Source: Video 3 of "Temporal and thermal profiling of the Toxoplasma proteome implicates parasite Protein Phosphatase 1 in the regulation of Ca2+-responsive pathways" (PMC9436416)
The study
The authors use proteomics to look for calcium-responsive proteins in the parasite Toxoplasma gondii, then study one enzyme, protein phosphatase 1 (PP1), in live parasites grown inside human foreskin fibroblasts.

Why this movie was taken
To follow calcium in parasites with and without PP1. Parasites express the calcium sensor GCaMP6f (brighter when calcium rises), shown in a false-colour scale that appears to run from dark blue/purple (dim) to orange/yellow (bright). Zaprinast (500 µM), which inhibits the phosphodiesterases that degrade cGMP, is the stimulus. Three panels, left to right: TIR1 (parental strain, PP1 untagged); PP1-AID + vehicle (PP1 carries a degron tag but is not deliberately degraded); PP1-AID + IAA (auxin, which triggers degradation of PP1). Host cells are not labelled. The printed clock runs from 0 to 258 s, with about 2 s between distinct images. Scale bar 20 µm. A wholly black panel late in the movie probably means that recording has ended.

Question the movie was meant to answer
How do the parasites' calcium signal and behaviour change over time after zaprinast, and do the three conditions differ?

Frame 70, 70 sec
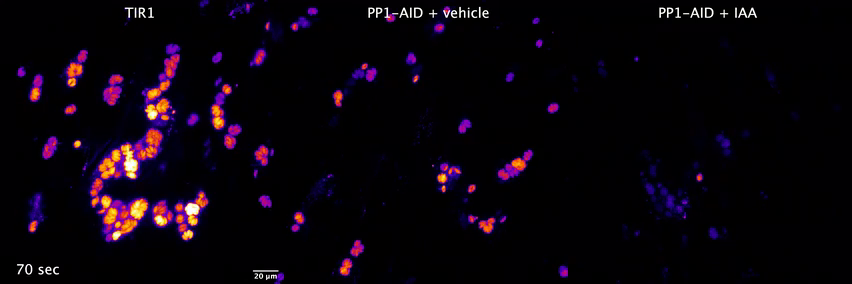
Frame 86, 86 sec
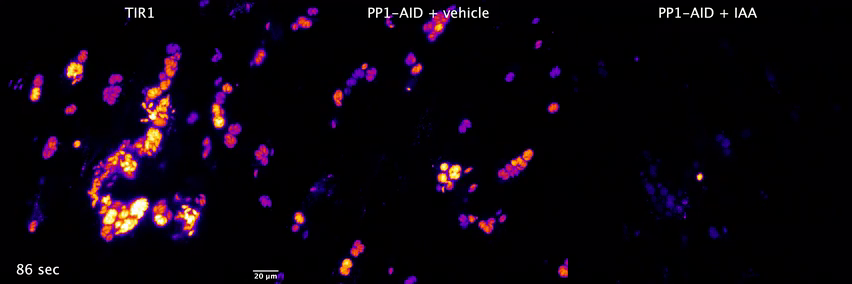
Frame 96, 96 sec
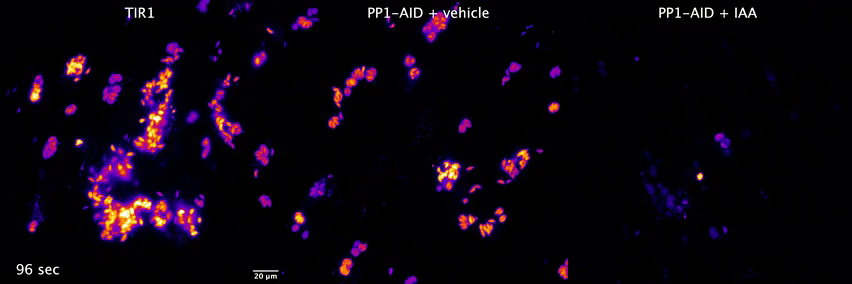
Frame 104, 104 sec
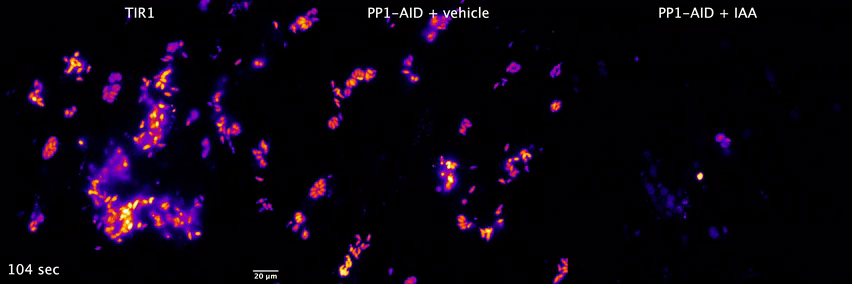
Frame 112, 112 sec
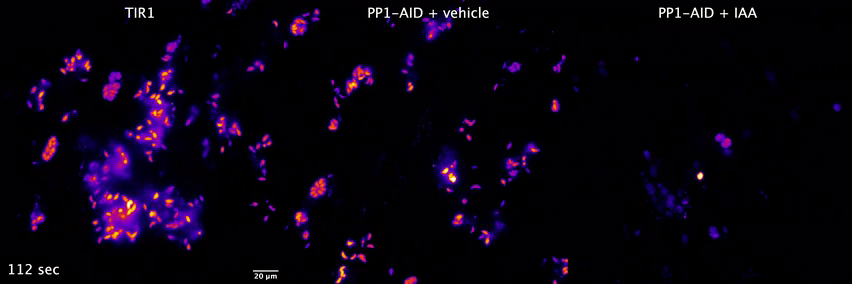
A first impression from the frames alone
First calcium rise is scattered vacuole by vacuole, but the second, larger rise is shared by neighbouring vacuoles. Frames show: in TIR1 first rises are scattered (about 34-66 s), yet several adjacent rosettes of the lower cluster move to the top of the scale together by about 80-86 s. The vehicle central rosettes surge together at about 84-86 s. The first IAA group does so at about 140-146 s, and most of the large IAA group at about 194-206 s, after waiting at unequal levels. Inference: control may pass from each vacuole's own cGMP threshold to a signal shared through one host cell, such as calcium entry or potassium loss after the first breach. If so, one escaping vacuole could recruit its neighbours. Host outlines are unlabelled, so a shared host cell is assumed.

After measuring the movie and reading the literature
Some neighbouring parasite nests surge with calcium together
In three groups within one film, neighbouring nests of Toxoplasma parasites showed an abrupt calcium surge within seconds of each other, including nests that had hardly responded before, but the cause and whether they share a host cell were not tested.

Untested first: the movie has no host marker, leak dye or ion change, so it cannot show why neighbouring vacuoles brighten together, or that they share a host cell.

When Toxoplasma is driven to leave its host, each vacuole brightens with calcium and then opens. The first reader proposed a scattered first rise and a shared, larger second rise. I converted colours to intensities and traced vacuoles.

Near-simultaneous local surges are present in three groups. In the large group without PP1, first rises spanned 132-190 s, yet 8 of 10 vacuoles rose sharply across 186-198 s. Elsewhere 2 of 17 did, but about nine of those had already opened or were opening; among about eight intact ones it was 2, leaving a borderline contrast. A trio (3/3) jumped at 138-146 s after rising at 100-114 s. In the vehicle field 3 of 4 central vacuoles jumped within frames 82-88. Groups and windows were picked after looking.

The two-stage rule is wrong as written. At least 4 of 10 vacuoles in the large group, and the vehicle rosette, had barely responded before; another had faded and rose again. In TIR1 first rises were already tight across the field (SD 3.7 s), and neighbours' second rises were no closer than chance (14 pairs, p=0.64). The vehicle pair test was positive on only 7 pairs.

Confinement is imperfect. One vacuole about 36 um from the vehicle group rose at the same moment, and a far one rose with the trio.

A leaking host cell is my best explanation, at about even odds. Vehicle parasites slide in frame 82 and the rosette beside them lights in frame 84; vacuoles near the large group deform or open just before it surges. But the trio surged before any visible exit. Matching vacuole age, another local signal, or chance remain open. With A23187 (Video 4) the traced clusters ramp smoothly, but signals there are slower altogether, so the missing steps are not specific.

The paper's Figure 7 and its supplement plot each vacuole but pool by condition. The nearest paper opened, PMC12611264, already describes calcium entering parasites after host permeabilisation and causing egress; PMC4223073 covers potassium suppression and PLP1-dependent leak. What is left is a modest lead: surges joined by late-responding neighbours in three groups of one movie. If they share a host cell, vacuoles in that cell are not independent measurements of egress timing.

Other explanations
1. Similar-age vacuoles reach the same intrinsic threshold together (about 20%). For: neighbours could have been infected together; TIR1 first rises are synchronous over the whole field (SD 3.7 s). Against: first rises in the large IAA group differ by up to 58 s, while late responders join the same event.

2. A local signal without host rupture: host calcium, acid or a diffusible factor (about 15%). For: surges precede visible opening of the surging vacuoles in both IAA groups. Against: nothing specific; it predicts the same traces and is untested.

3. Artefact or chance grouping: clipping, focus, moving parasites, windows and groups picked by eye (about 15% overall, more for TIR1). For: TIR1 values near the ceiling, noisy detector, distant coincidences (f_1, b_left), and many outsiders already open. Against: most IAA and vehicle vacuoles were well below the ceiling, and some fell while neighbours rose, which a focus change would not give.

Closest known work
Nearest, opened by keyword: PMC12611264. It states that egress calcium probably starts from stores, that outside calcium is needed to reach the threshold in time, and that saponin leak of the host lets calcium into parasites and causes egress (citing Vella 2021, Borges-Pereira 2015). Same: store release, then entry after host leak. Differs: artificial leak; no comparison of neighbouring vacuoles in the passages read. Left as new: only the near-simultaneous surge across vacuoles, including late responders, in three groups.

PMC4223073 (opened by keyword): potassium suppresses motility; PLP1-dependent membrane leak; reference list includes Moudy 2001 on potassium loss triggering egress. Differs: no calcium timing between vacuoles in the passages read.

PMC9113570 (opened): vacuole acidification before egress; no match for same host cell, multiple vacuoles or synchrony.
PMC6152992 (opened): PKA restrains calcium; no coupling between vacuoles in the passages read.

Not opened: PMC9624417, PMC9600588, PMC6532924. Vella 2021, Moudy 2001 and Borges-Pereira 2015 were seen only as cited. Searches on synchronous or neighbour-triggered egress found no title or opening describing it; that is weak evidence of absence.

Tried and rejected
Automated onsets with neighbour-pair permutation: positive only for vehicle (7 pairs), negative for TIR1, not run for IAA; movement and clipping make it unreliable. First automatic segmentation merged the IAA trio. First vehicle hand ROIs were misplaced by the title strip and replaced; the a check vehicle values are not used. An automatic IAA list included escaped parasites. A travelling wave in the large IAA group: onset does not follow distance. A whole-field cause (drug, focus) is not favoured because intact far vacuoles such as f_2 and f_3 stayed flat, but the comparison of 2/17 outsiders overstated this since about half were already open. Not run, no calls left: neighbour test on IAA, a random-group and random-window null, and an intact-only outsider list drawn blind.

